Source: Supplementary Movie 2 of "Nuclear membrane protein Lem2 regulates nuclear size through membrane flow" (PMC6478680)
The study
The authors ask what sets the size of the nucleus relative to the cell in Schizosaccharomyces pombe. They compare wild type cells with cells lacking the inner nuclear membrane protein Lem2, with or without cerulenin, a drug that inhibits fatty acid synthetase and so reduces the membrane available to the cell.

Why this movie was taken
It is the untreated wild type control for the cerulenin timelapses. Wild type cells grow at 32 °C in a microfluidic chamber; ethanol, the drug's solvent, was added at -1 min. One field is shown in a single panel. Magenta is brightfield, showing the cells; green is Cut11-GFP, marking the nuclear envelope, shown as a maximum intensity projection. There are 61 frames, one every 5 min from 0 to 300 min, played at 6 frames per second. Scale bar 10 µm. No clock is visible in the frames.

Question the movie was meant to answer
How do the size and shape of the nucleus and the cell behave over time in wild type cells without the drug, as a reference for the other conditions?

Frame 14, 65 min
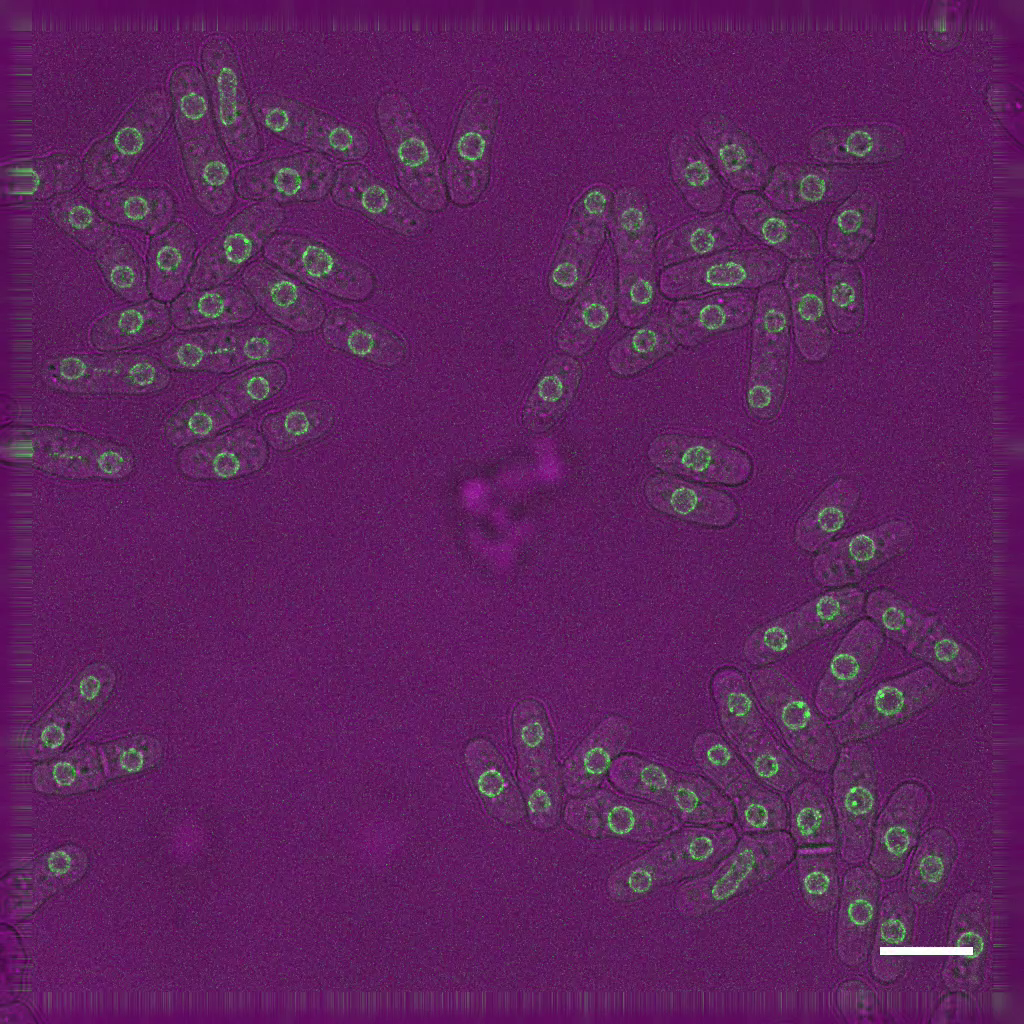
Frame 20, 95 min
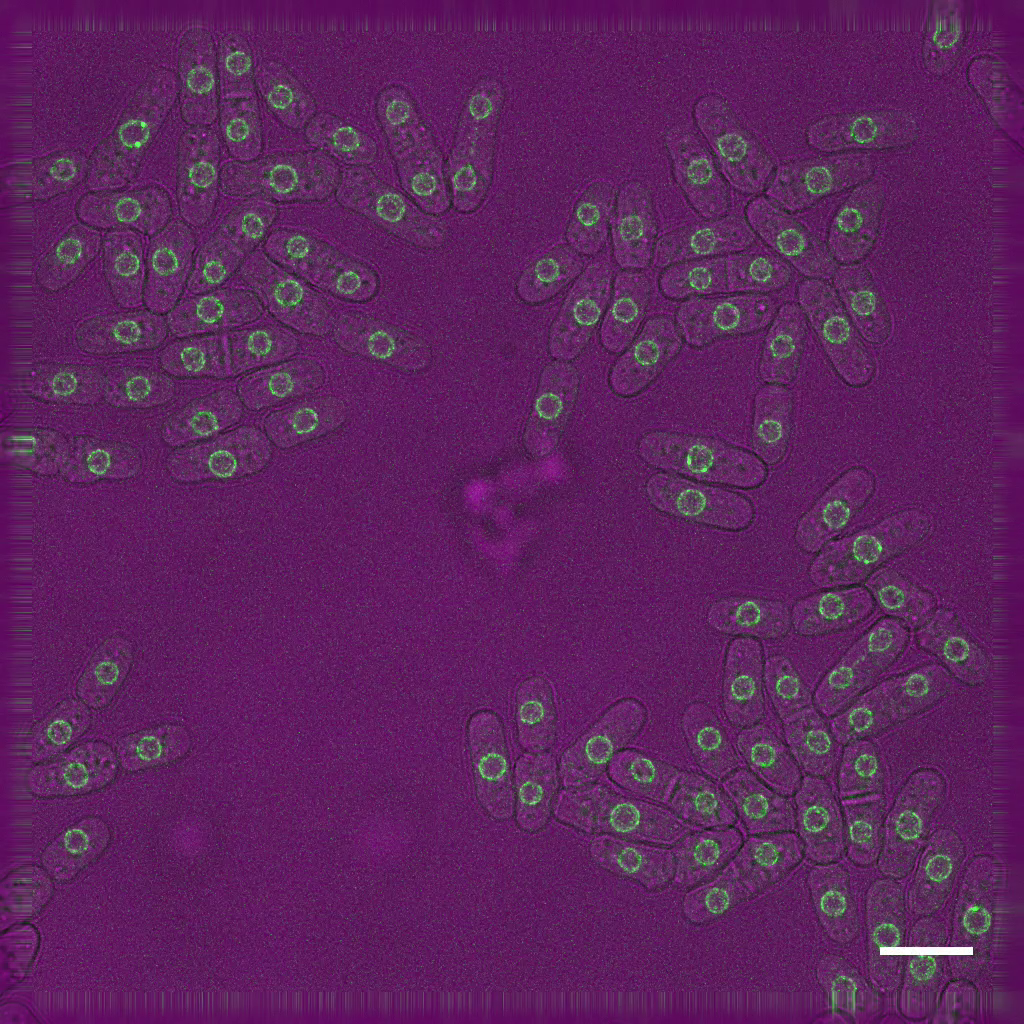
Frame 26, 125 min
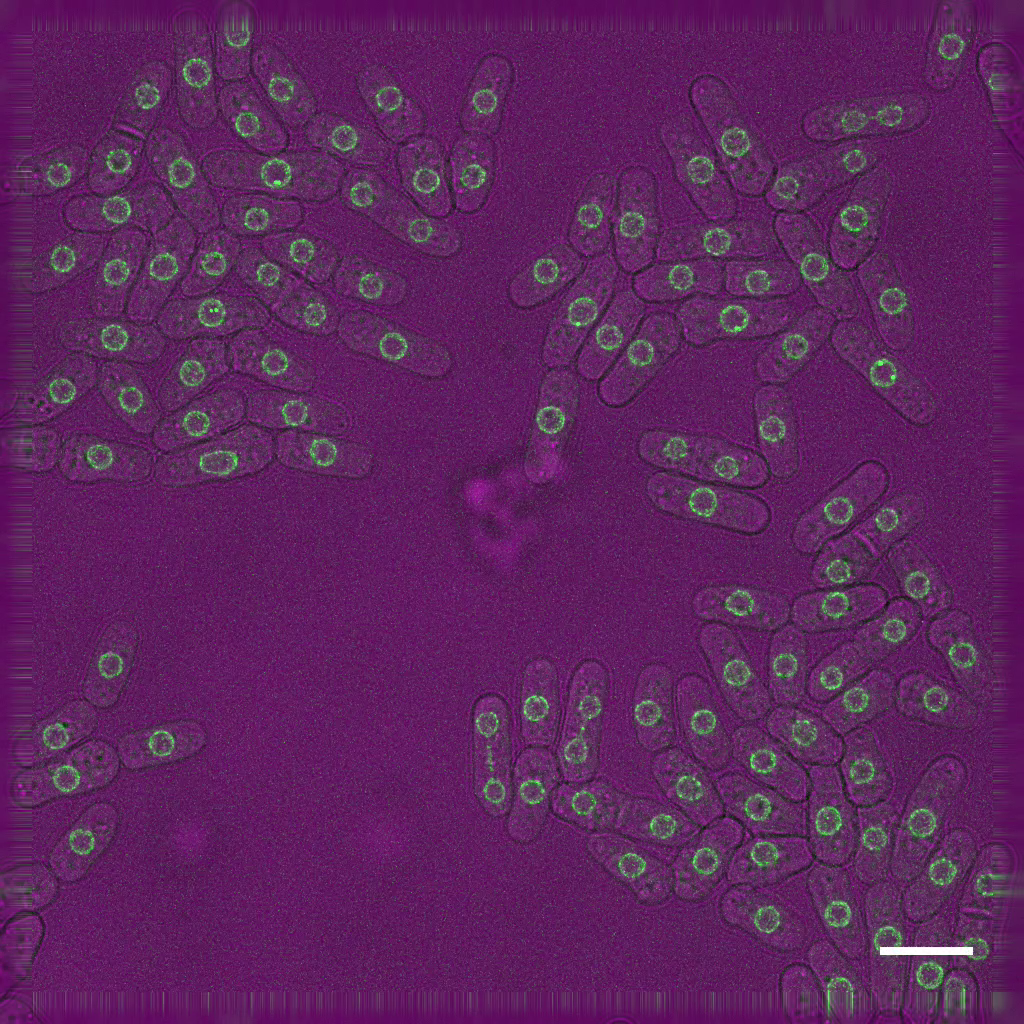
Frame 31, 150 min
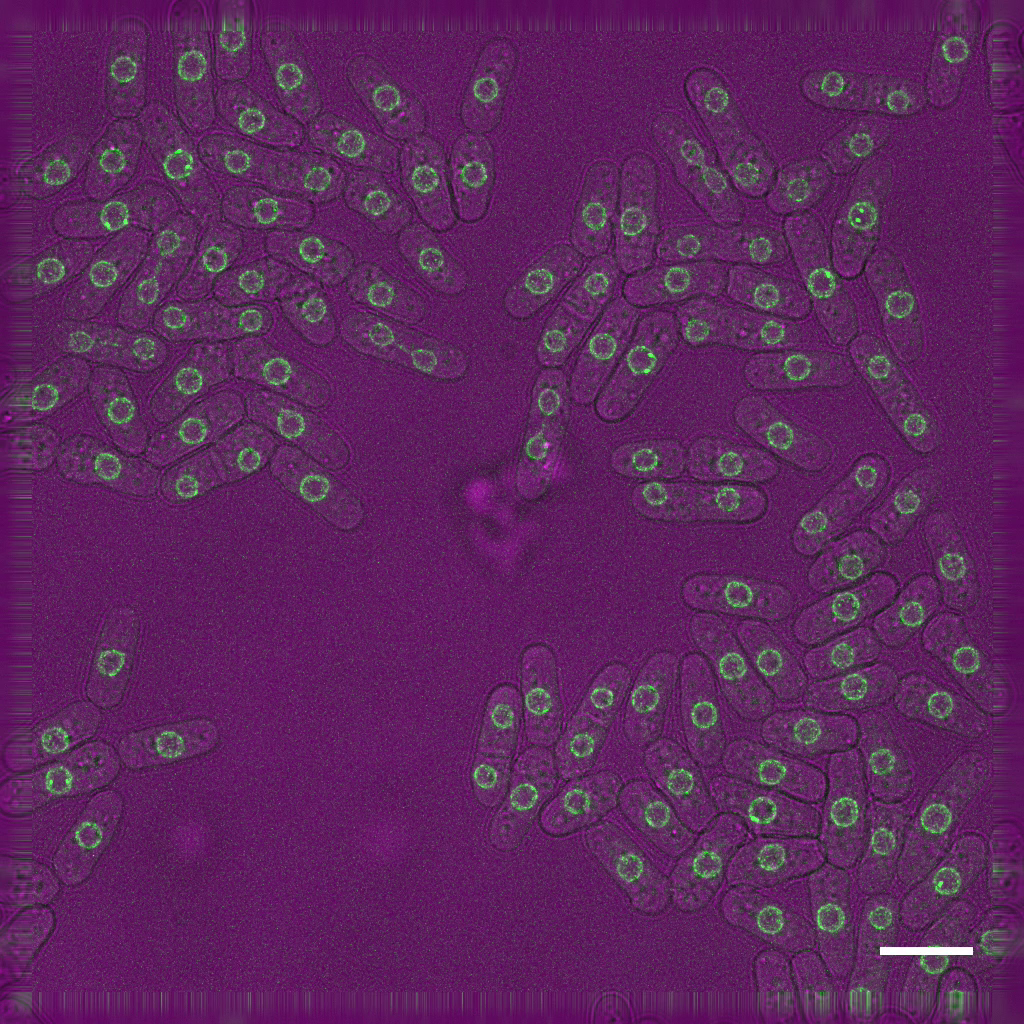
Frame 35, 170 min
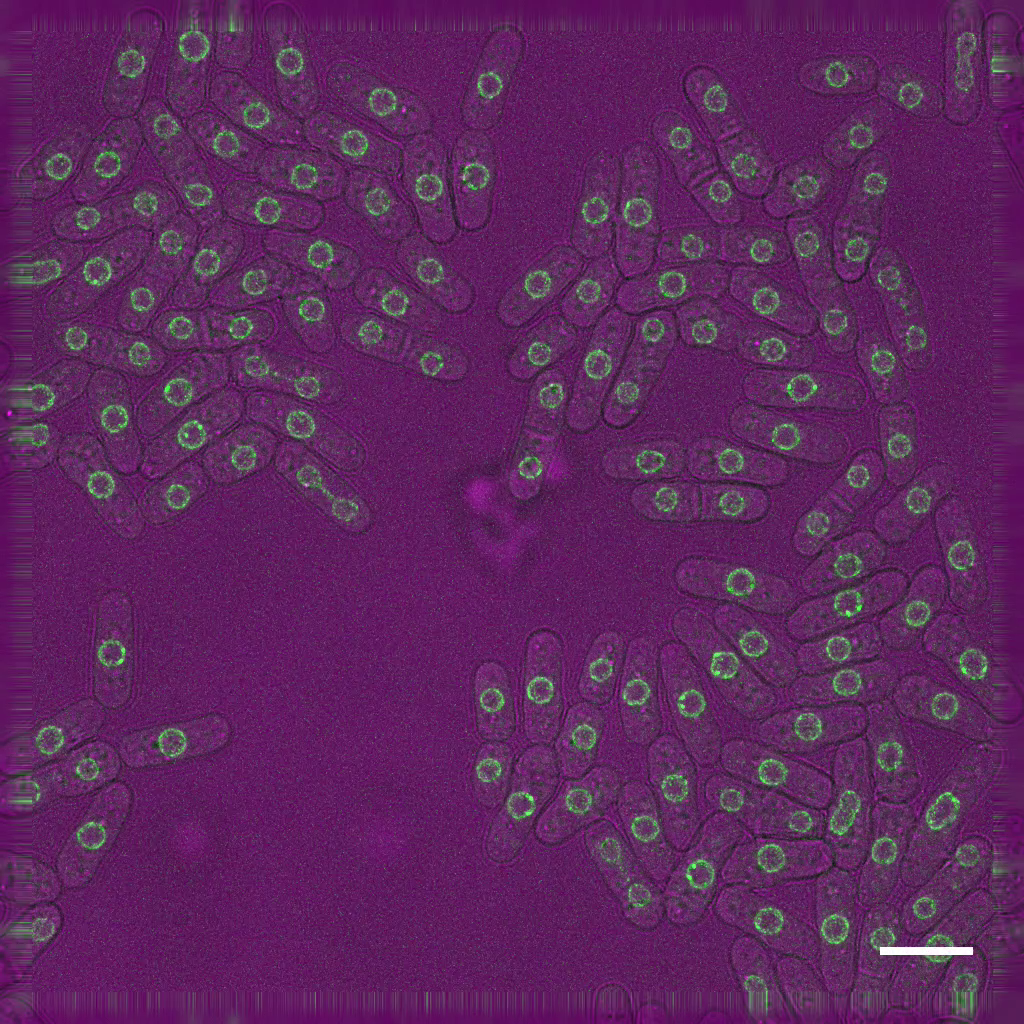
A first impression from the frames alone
Two sister cells divide their nuclei about 70-75 min apart, and the late sister becomes over-long with a large, slightly oval nucleus. Frames: one mother nucleus gives two similar daughters by 50 min, and the sisters separate around 75-85 min. The inner sister has bright Cut11 foci at 170 and bridged daughters at 180 min, an interval of about 130 min. The outer sister keeps lengthening, with one nucleus that enlarges and turns slightly oval, and splits only at 250-255 min, an interval of about 200 min. The notes followed the late cell but did not link it to its sister. Established: fission yeast size control normally keeps sister cycle times fairly close. Inference: either the sisters were born with different sizes or growth rates, or mitotic entry was delayed in one (checkpoint, stress or local environment). The late cell is also a natural test of nuclear scaling, because the cell grows beyond its neighbours' division length without drug or mutation, and the nucleus appears to grow with it.

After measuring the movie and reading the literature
One of two equal sister yeasts divides late
In one of 40 tracked pairs of fission yeast sisters, two cells born the same size grew at nearly the same speed, but one kept growing for about 70 minutes after its sister had divided, and then divided normally.

What cannot be tested comes first. The movie has no DNA, replication or checkpoint marker, so the phase and cause of the delay described here are open, and the late cell's daughters are not filmed to their next division. The event is one sister pair of 40 in one movie.

In this untreated wild type colony one mother nucleus divides at 45-50 min and both daughters can be followed without a break. The inner sister divides its nucleus at 180 min, after about 130 min. The outer divides at 250-255 min, after about 205 min. The first reader's observation is correct.

It is unusual for this field. After a first tracking pass that missed the inner division, the revised pass gave 40 complete pairs with a median gap of 15 min; this pair has 75 and the next 40. The outer sister has the longest of 104 intervals and the largest pre-division nucleus of 174. One unresolved pair could have a gap of 65 min or more, but probably reflects a tracking error. The oval shape is real but shared: 3 of 156 nuclei are more oval.

One proposed interpretation fails. The sisters were born equal (nuclei 447 and 446 px; cells 8.6 and 8.5 µm) and elongated at 3.65 and 3.57 µm per hour to 175 min. When the inner entered mitosis at about 14 µm the outer was 13.5 µm. It kept growing to 18.7 µm.

Little of the time was lost in mitosis. Sustained Cut11 foci appear in the outer only in its last three frames, as in the population average, against two in its sister. It then split evenly, built a septum and separated. The supported reading is a delay of mitotic entry in interphase; G2 is inferred. A transient checkpoint delay and the tail of a noisy size control both fit. Local environment and diploidisation are less likely but not excluded; some other large gaps also lie in the right half of the field.

The nucleus roughly kept pace: N/C 0.108-0.121 while length rose 2.2-fold. The method has about 10% error, as the inner sister's fall to 0.101 shows. This agrees with known nuclear size homeostasis (PMC6899009).

The source paper's text, Fig. 2 and the supplements searched do not report this lineage. The nearest paper, PMC5332158, reports wild type division at 16 ± 2.2 µm and 2.05 ± 0.45 h; sister timing noise and probabilistic mitotic entry are also known. The lem2-delta movie gave six pairs, gaps up to 55 min, and the other wild type movie is too short. This is a clean example of known variation, of modest interest.

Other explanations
Unequal birth size or growth rate (first reader's option): contradicted; birth size equal, growth differed by about 2% in rate and 4% in length at frame 36. Probability 0.03.
Prolonged mitosis or spindle checkpoint arrest: contradicted as the main cause, because sustained foci precede division by three frames only. Probability 0.03.
Local environment (open space, flow, contact): not tested systematically. For: several of the larger gaps lie in the right half of the field, for example 35 min at (553,865) and 30 at (713,801). Against: both sisters grew equally until the inner divided. Probability 0.10.
Diploidisation in the outer sister: not excluded. Width about unchanged, ordinary symmetric division, and nuclear volume about 1.44 times the usual pre-division value (from areas), less than doubling. Probability 0.07.
Tracking error for this pair: excluded by frame-by-frame viewing. Probability below 0.01.

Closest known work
Nearest: PMC5332158 (opened). Wild type S. pombe in microfluidics, doubling time 2.05 ± 0.45 h, division length 16 ± 2.2 µm, n=13,453; hyper-elongated cells are read as checkpoint activation, though in dying cells. Same: over-long wild type cells. Our 18.7 µm is about 1.2 SD above their mean and 205 min about 3 SD, in another strain and device. Different: our cell recovered, and its sister serves as control.
PMC3977849 (opened): compares sister doubling times; they correlate, with noise rising as cells take longer, and the text names cellular insults and DNA damage. Different: no nuclear marker. Its Fig. 7 scatter was not seen.
PMC6488275 (opened): mitotic entry is probabilistic, rising with size, with noisy Cdc13. It can explain a tail.
PMC7888708 (opened): wild type CV of division length 5-8%; checkpoint activation gives long-cell skew.
PMC6899009 (opened): N/C ratio held constant and corrected. Ours is one example.
PMC5478097 (opened): hyper-elongation as one mode of spontaneous death. Our cell did not die.
Left as new: only the combination in one lineage of equal birth, equal growth, late mitosis and a proportionate nucleus.

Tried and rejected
First tracker pass: missed the inner sister's division and gave a maximum gap of 40 min, so it was revised.
Apparent larger gap in pair 42: a missed division, confirmed by eye.
Birth nuclear size as predictor of the late sister: r = -0.21 over 39 pairs, weak.
Cut11 focus at frame 38 as an abortive mitosis: 1.52, above the population 95th percentile, but the inner sister shows 1.52 at frame 26 without dividing; treated as noise, not disproved.
Cut11 brightening of the outer as a separate effect: summed signal rises about in proportion to nuclear area.
Withdrawn: the statement that neighbours kept normal intervals, which was not measured.

